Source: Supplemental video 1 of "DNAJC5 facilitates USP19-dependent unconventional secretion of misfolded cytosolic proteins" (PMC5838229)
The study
The authors use cultured mammalian cells to study how misfolded cytosolic proteins are released from cells by an unconventional secretion pathway, and test the roles of the deubiquitinase USP19, the chaperone HSC70 and its co-chaperone DNAJC5.

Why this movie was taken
It is part of the work on where DNAJC5 sits in the cell. Live COS7 cells express mCherry-Rab9, a late endosome marker, and DNAJC5 tagged with photoactivatable GFP (pA-GFP-DNAJC5), which becomes green fluorescent only after activation. A 405 nm laser was applied to a peri-nuclear region where Rab9-positive vesicles are concentrated, so that DNAJC5 there could be labelled selectively. Dual-colour confocal imaging; three panels: left, mCherry-Rab9 (magenta); middle, pA-GFP-DNAJC5 (green); right, the two merged. The printed clock runs from 0 to about 290 s over 30 frames, about 10 s apart. Scale bar 5 µm.

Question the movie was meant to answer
Where is the activated DNAJC5 found in the living cell, and how does its distribution compare with that of Rab9 over time?

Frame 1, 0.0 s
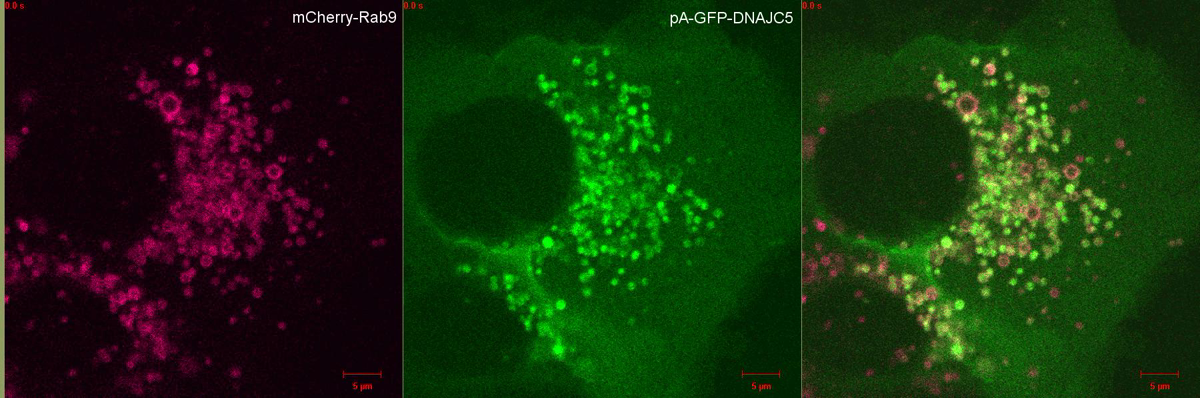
Late endosomes in this COS7 cell crowd beside the nucleus, where dynein-driven transport along microtubules normally gathers them. Rab9, a small GTPase that in its GTP-bound form sits on the cytosolic face of late endosomes and helps recycle cargo receptors to the Golgi, outlines the larger ones as rings, so mCherry reports their limiting membrane. DNAJC5 is an HSC70 co-chaperone, known to anchor to membranes through a palmitoylated cysteine string. In the proposed pathway, it works with USP19 and HSC70 to export misfolded cytosolic proteins. Photoactivating only the perinuclear pool asks whether DNAJC5 stays with these endosomes or moves to other membranes.

At clock zero activated DNAJC5 is already visible, mostly on vesicles within the Rab9 cluster. The overlap is extensive but uneven: many DNAJC5 vesicles look filled rather than ringed, the largest Rab9 rings carry relatively little, and some outlying Rab9 vesicles show almost none, perhaps because they lay outside the activated region. A fainter DNAJC5 signal spreads through the cytoplasm and spares the nucleus; it could be soluble protein, small carriers or plasma membrane above and below the focal plane. A single frame cannot show whether any of these pools exchange.

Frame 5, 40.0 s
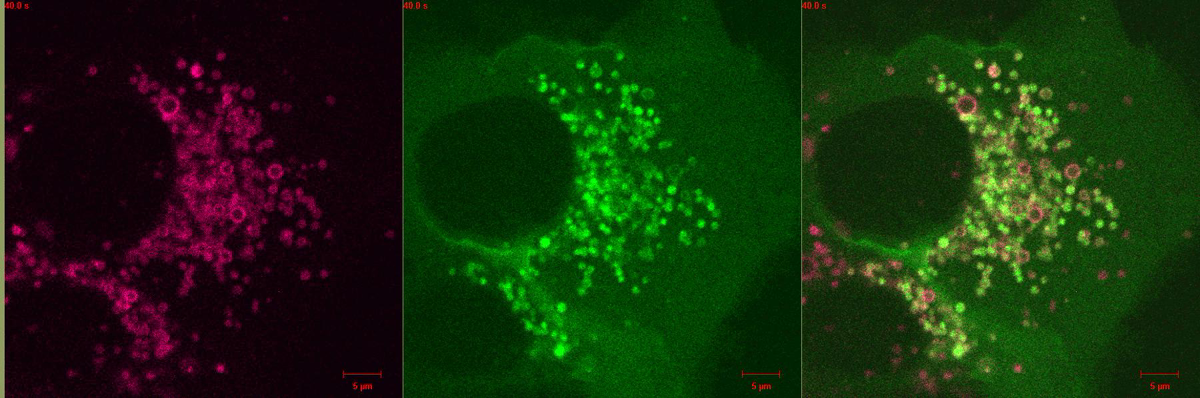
The late endosomes keep shuffling while activated DNAJC5 stays with them, so over 40 s most of its vesicle-bound pool shows no visible sign of dispersing. Small Rab9 vesicles at the cluster's edge change neighbours from frame to frame. The largest rings hardly move, perhaps because they are hemmed in or tethered. Rings that sharpen inside the cluster have probably moved into focus rather than newly formed, and at 10 s intervals I cannot follow the crowded vesicles well enough to claim fusion or fission.

Several outlying Rab9 vesicles still lack obvious DNAJC5, although the faint activated pool surrounds them. This suggests that any transfer onto them is slow on this timescale, as expected if palmitoylation holds DNAJC5 on membranes, though they may simply bind little of it.

DNAJC5 also traces a thin, wavy line at the cell margin without Rab9. This is probably plasma membrane, where tagged DNAJC5 is also found in other cultured cells [PMC9809949]. The line is already present at 0 s and keeps about the same contrast, so nothing here shows endosomes delivering DNAJC5 to it. Its small shifts in shape are what a ruffling edge would give.

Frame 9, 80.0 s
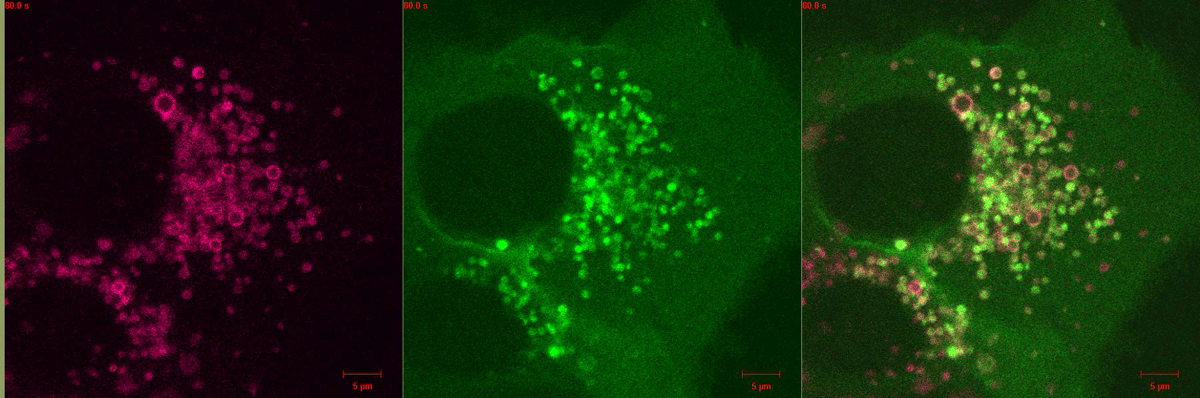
One compact, DNAJC5-rich late endosome now gives direct evidence that the two proteins travel on the same organelle. It moves along the nuclear edge, away from the main cluster, and its Rab9 and DNAJC5 signals shift together in every frame. It covers about 5.4 µm in 40 s in one direction, which makes chance overlap unlikely. Microtubule motors probably carry it. Its average of roughly 0.14 µm/s is slow compared with typical motor runs, yet its steps are even, 1.1 to 1.6 µm in each 10 s. Steady drag from crowding or opposing motors could slow it; stops shorter than the frame interval would not be seen.

Elsewhere, a string of Rab9 vesicles at the edge of the cluster loosens, while the largest rings stay nearly in place. DNAJC5 remains on the perinuclear vesicles, and outlying Rab9 vesicles still show little, so transfer between them remains undetectable.

The DNAJC5 line at the cell margin persists without a clear gain in brightness, so I see no sign of steady delivery to the plasma membrane.

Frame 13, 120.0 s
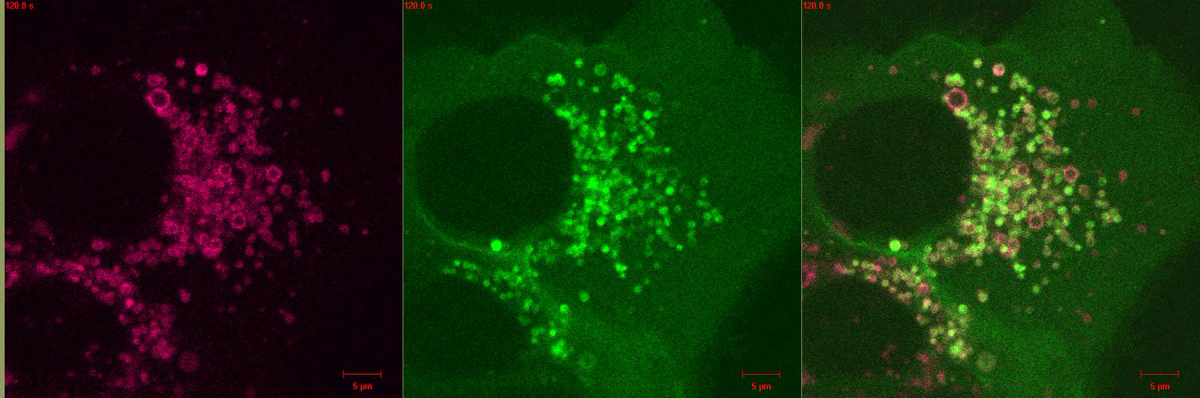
The late endosomes shift from a directed run to local jostling, and DNAJC5 stays with them. The compact DNAJC5-rich endosome at the nuclear edge has nearly stalled. It gains only about 0.8 µm in the same direction over 40 s, with one small backward step, and Rab9 and DNAJC5 still move as one. The stop follows an even run, so its motors may have let go, opposing motors may balance, or it may have become tethered; the movie cannot tell these apart.

The largest Rab9 ring, which I called nearly immobile, creeps about 1 µm along the nuclear edge, mostly in the last 20 s, while other large rings hold position. It is therefore restrained rather than fixed.

DNAJC5 outlines several vesicles as faint rings, as expected for a membrane-anchored protein; the filled-looking ones may simply be too small to resolve. Near the second nucleus, one bright DNAJC5 spot dims abruptly at the end, more likely from leaving focus than releasing protein, since its neighbours stay bright. Outlying Rab9 vesicles still show no clear gain.

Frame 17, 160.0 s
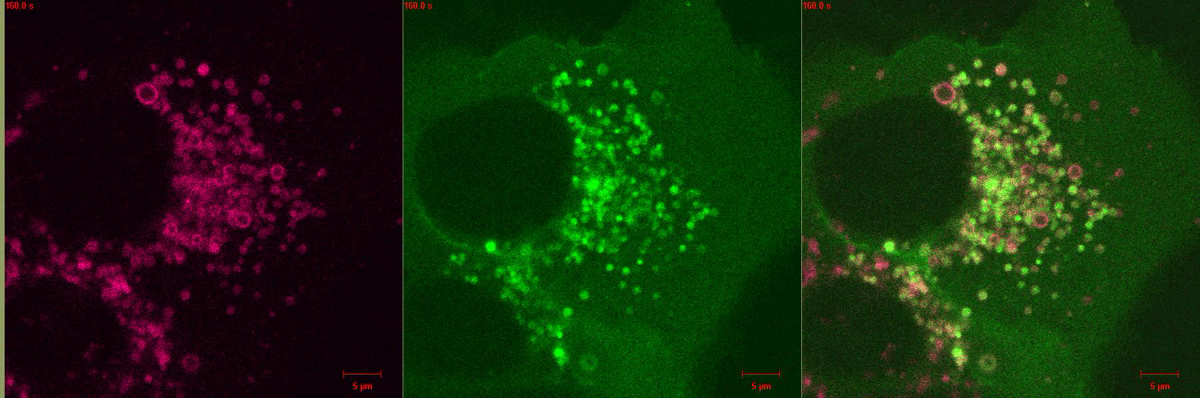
The late endosomes keep rearranging, and the activated DNAJC5 rearranges with them. The largest Rab9 ring moves another 1.5 to 2 µm around the nuclear edge, in small steps that keep nearly the same direction. Two other large rings shift only about 0.5 µm, so whole-cell drift cannot explain this. A motor pulling against crowding or tethers is a plausible cause, though being pushed by neighbours is also possible. As the ring clears brighter neighbours, a faint DNAJC5 rim becomes visible on it, so its limiting membrane carries DNAJC5, but sparsely.

Between the two nuclei, Rab9 vesicles that formed a loose chain bunch into a dense clump over 10 to 20 s and largely stay there. DNAJC5 vesicles crowd into the same place. This could be clustering or stacking in the focal plane, and it does not demonstrate fusion. The DNAJC5 spot that had dimmed beside the second nucleus regains its brightness by 140 s, which supports a focus change over protein loss.

The compact DNAJC5-rich endosome edges a little under 1 µm farther from the cluster, too little to call a new run. A large outlying endosome beside the second nucleus shows matching Rab9 and DNAJC5 rings, supporting a shared limiting membrane. Small peripheral Rab9 vesicles show no clear gain.

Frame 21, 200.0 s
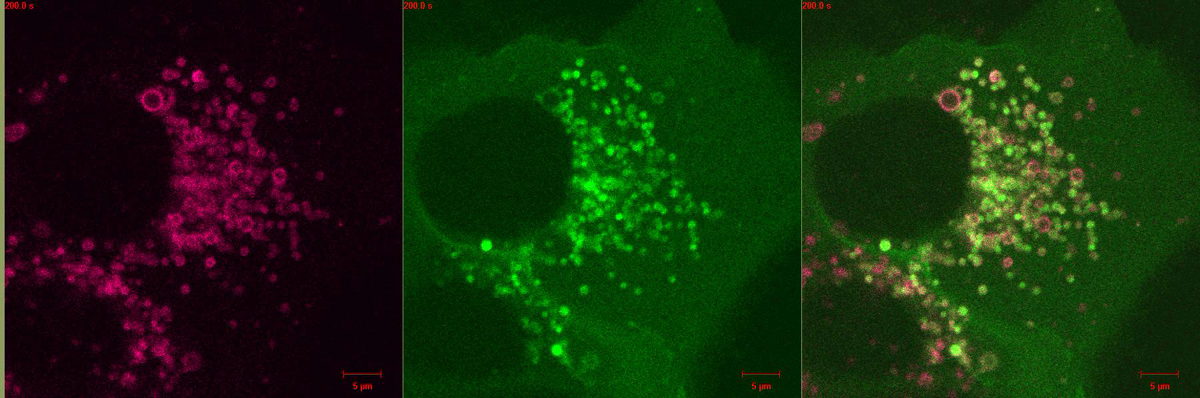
The late endosomes jostle without any visible net export of DNAJC5 from the perinuclear pool. Between the two nuclei, the dense Rab9 clump holds through the interval and is only slightly looser at the end. A bright Rab9 ring shows inside it at 180 to 190 s, so at least some vesicles in the clump keep their own outline. This favours close packing, or overlap in the focal plane, over fusion into one body.

The largest Rab9 ring barely moves for 20 s, then steps about 1 µm toward the main cluster. Other large rings shift partly the same way, so somewhat over half of this is its own movement. A Rab9 crescent now hugs its side, probably a neighbouring endosome pressed against it. Contact is plausible, but I see no merging, and the ring still carries little DNAJC5.

The bright DNAJC5 spot beside the second nucleus keeps its brightness and looks rounder as a neighbour separates from it, so its shape change needs no new DNAJC5. Rab9 structures on the far side of the main nucleus still lack DNAJC5, so spread to them remains undetectable after 200 s.

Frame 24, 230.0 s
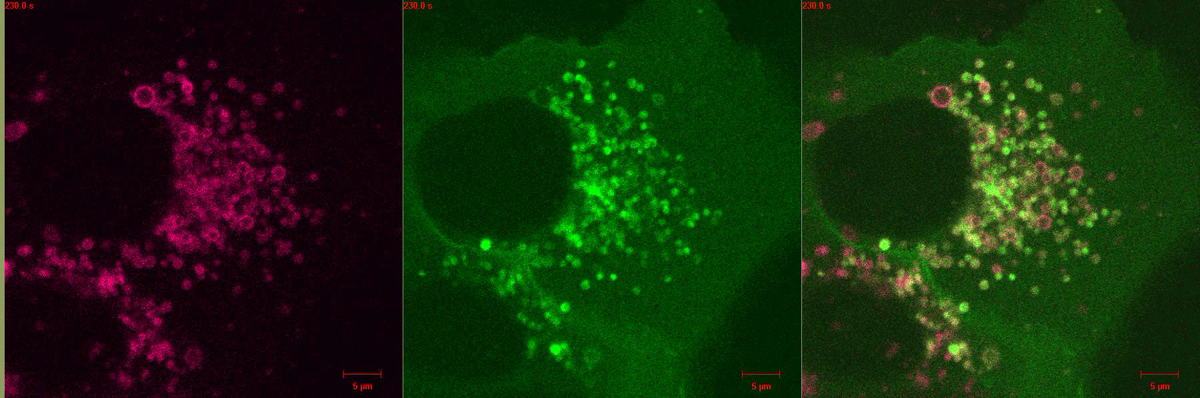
The late endosomes keep jostling in place, and contacts among them come and go while DNAJC5 stays on the perinuclear vesicles. The largest Rab9 ring reverses its last step. It moves about 1 µm away from the main cluster, mostly in the first 20 s, then stops, while other large rings shift less than 0.5 µm. Opposing motors or an elastic tether could produce this back-and-forth. The Rab9 crescent beside it separates and fades, so the contact was probably temporary, though the crescent's final dimming may be loss of focus.

A Rab9 strand again links this ring to the cluster along the nuclear edge, as one did around 180 s. DNAJC5 marks the strand as separate beads, so a row of unresolved vesicles is more likely than a membrane tubule. Between the nuclei, Rab9 vesicles stay bunched in a bright clump.

Fine DNAJC5 lines without matching Rab9 sharpen there, perhaps plasma membrane folds or a cell border coming into focus. The compact DNAJC5-rich endosome remains stalled, and peripheral Rab9 vesicles show no clear gain.

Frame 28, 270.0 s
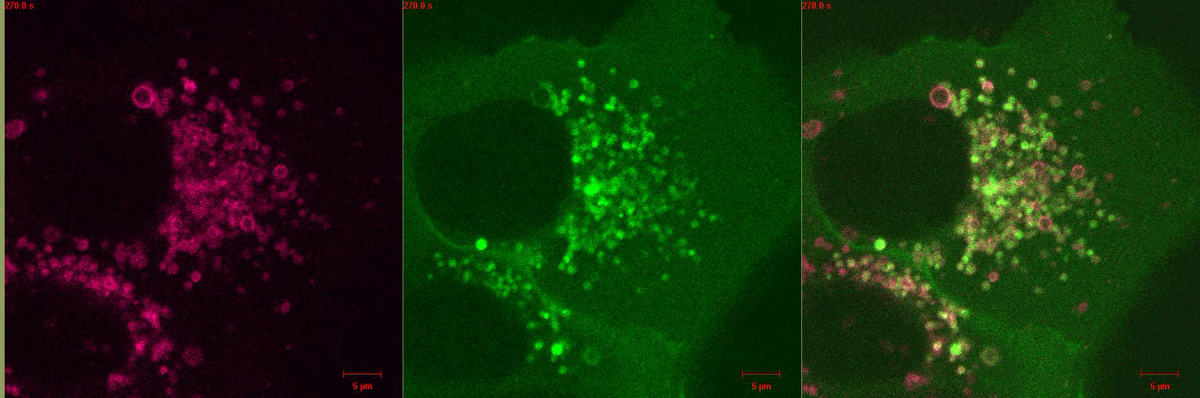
The late endosomes keep making and breaking contacts without moving far, and DNAJC5 remains with them. The Rab9 strand beside the largest ring becomes beaded after about 20 s, then a gap opens along the nuclear edge, leaving small vesicles against the ring. This again favours a row of unresolved vesicles over a continuous tubule, though a tubule that broke up could look similar. The ring itself barely moves, and its faint DNAJC5 rim gains nothing clear.

Between the nuclei, the Rab9 clump spreads partly into a chain along the second nucleus, so the bunching is loose. A few DNAJC5-positive vesicles there now lie roughly 4 µm farther along that nucleus than any did at the start, among Rab9 vesicles without visible DNAJC5. Most carry Rab9, so moving endosomes, rather than transfer between them, can slowly mix the labelled and unlabelled pools, although a focus change could add to this.

The fine DNAJC5 lines give way to one smoother, Rab9-free line that runs from between the nuclei toward the outer margin. It is more like a border between two cells than endosomal tubules. A DNAJC5 patch inside the main cluster brightens slightly near 250 s, probably vesicles crowding together. The compact endosome stays nearly stalled, and small peripheral Rab9 vesicles still lack clear DNAJC5.

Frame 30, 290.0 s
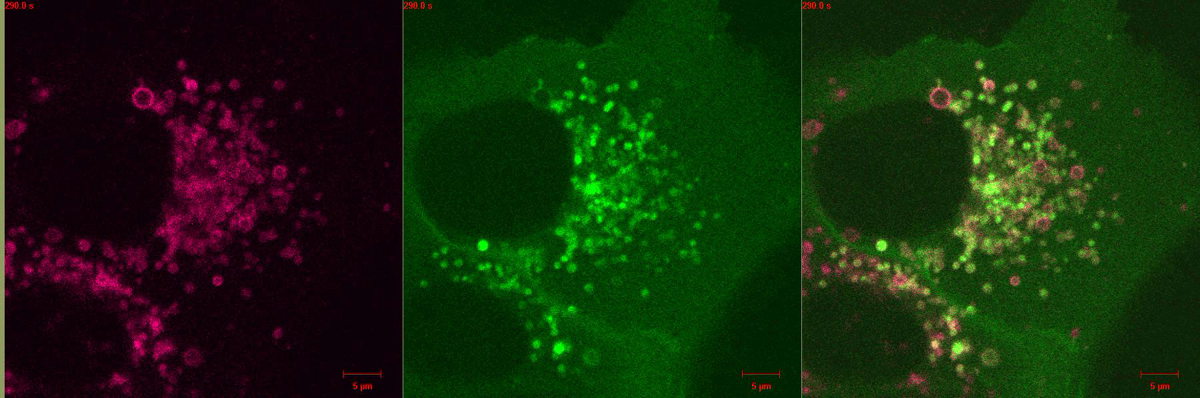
The late endosomes end the movie as they began, clustered beside the nucleus with activated DNAJC5 still on many of them, while a few Rab9 vesicles at the edge move more freely. One small Rab9 ring just outside the cluster makes two steps of about 1.7 µm in different directions, and an outlying Rab9 vesicle moves 3 to 4 µm farther away. Motor transport probably explains both. Neither shows clear DNAJC5, so this traffic is not visibly spreading the activated pool.

The largest Rab9 ring and the compact DNAJC5-rich endosome hardly move, and the Rab9 chain between the nuclei bunches slightly again.

Over 290 s, co-movement and matching rings support DNAJC5 residing on the membrane of Rab9 late endosomes, with a weaker cytoplasmic or plasma membrane pool. The DNAJC5 signal in the cluster fades by about a fifth and the cytoplasmic signal by roughly a tenth. The cytoplasm does not brighten as the vesicles fade, so bleaching or focus drift explains this more simply than release, though a small loss cannot be excluded. Unactivated DNAJC5 is invisible, so Rab9 vesicles without signal may still carry it. No secretion event is resolved, so the movie places DNAJC5 without showing export.

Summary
Late endosomes carry DNAJC5, an HSC70 co-chaperone anchored to membranes by palmitoylated cysteines [PMC9876576], and keep it as they move. At 0 s activated DNAJC5 is concentrated on vesicles in the perinuclear Rab9 cluster, with a weaker signal across the cytoplasm. Through 290 s the cluster jostles but does not disperse, and most of the vesicle-bound DNAJC5 stays there. The cluster's DNAJC5 signal fades by about a fifth without any rise in the cytoplasm, which bleaching or focus drift could explain.

Between 40 and 80 s a compact, DNAJC5-rich endosome travels about 5.4 µm along the nuclear edge, its Rab9 signal shifting with it, probably by microtubule motors. It then slows sharply and creeps only about 2.4 µm more by the end. The largest Rab9 ring, poor in DNAJC5, moves about 3 µm around the nucleus by 160 s, then steps back and forth. Between the nuclei, Rab9 vesicles bunch by 160 s, stay mostly bunched, and partly spread into a chain by 270 s, which suggests loose crowding. No fusion, fission or secretion is resolved.

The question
Activated DNAJC5 sits mainly on perinuclear vesicles, with a weaker cytoplasmic or plasma membrane pool. The overlap is lopsided: nearly every bright DNAJC5 vesicle coincides with Rab9, but only about 60% of the Rab9 vesicles in the cluster show clear DNAJC5. It persists from 0 to 290 s, with the two signals correlating at about 0.75 in the cluster throughout. The strongest evidence is the co-moving endosome (40 to 80 s) and the matching Rab9 and DNAJC5 rings beside the second nucleus (160 s). Small outlying Rab9 vesicles gain no clear DNAJC5, although DNAJC5-positive vesicles reach about 4 µm farther along the second nucleus by the end.

The movie answers clearly that much of the activated pool lies on late endosomes and stays there for five minutes. It answers the full distribution only partly, because DNAJC5 outside the activated region is invisible and crowded vesicles are not resolved. It does not show export. Later work by other assays argued against endolysosomes as the secretory intermediate and pointed to a perinuclear LAMP1-negative compartment [PMC9809949]; Rab9 alone cannot separate these.

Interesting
First, DNAJC5 and Rab9 levels differ between vesicles. The largest rings in the main cluster have strong Rab9 and sparse DNAJC5, while many small vesicles look filled with DNAJC5. These could be endosome subtypes, or DNAJC5 could lie inside some of them; a pH-sensing tag has found DNAJC5 both on the surface and in the lumen of endolysosomes in other cells [PMC9809949]. I am confident of the unevenness but not of a luminal pool here. Super-resolution imaging, protease protection and LAMP1 or Rab7 co-labelling would test this.

Second, DNAJC5 may have two mobility classes. The diffuse signal already fills the cell at 0 s, while the vesicle pool persists. This could mean a fast soluble pool and a slowly exchanging anchored one, though background activation could contribute; moderate confidence. Pre-activation frames, faster imaging and a palmitoylation-deficient mutant would help.

Third, DNAJC5 marks Rab9-free lines at the cell margin from 0 s and between the nuclei, clearest from 230 to 270 s. They are probably plasma membrane and a border between two cells. The margin line does not brighten, so delivery from endosomes is not seen; a membrane dye with TIRF imaging could detect it.

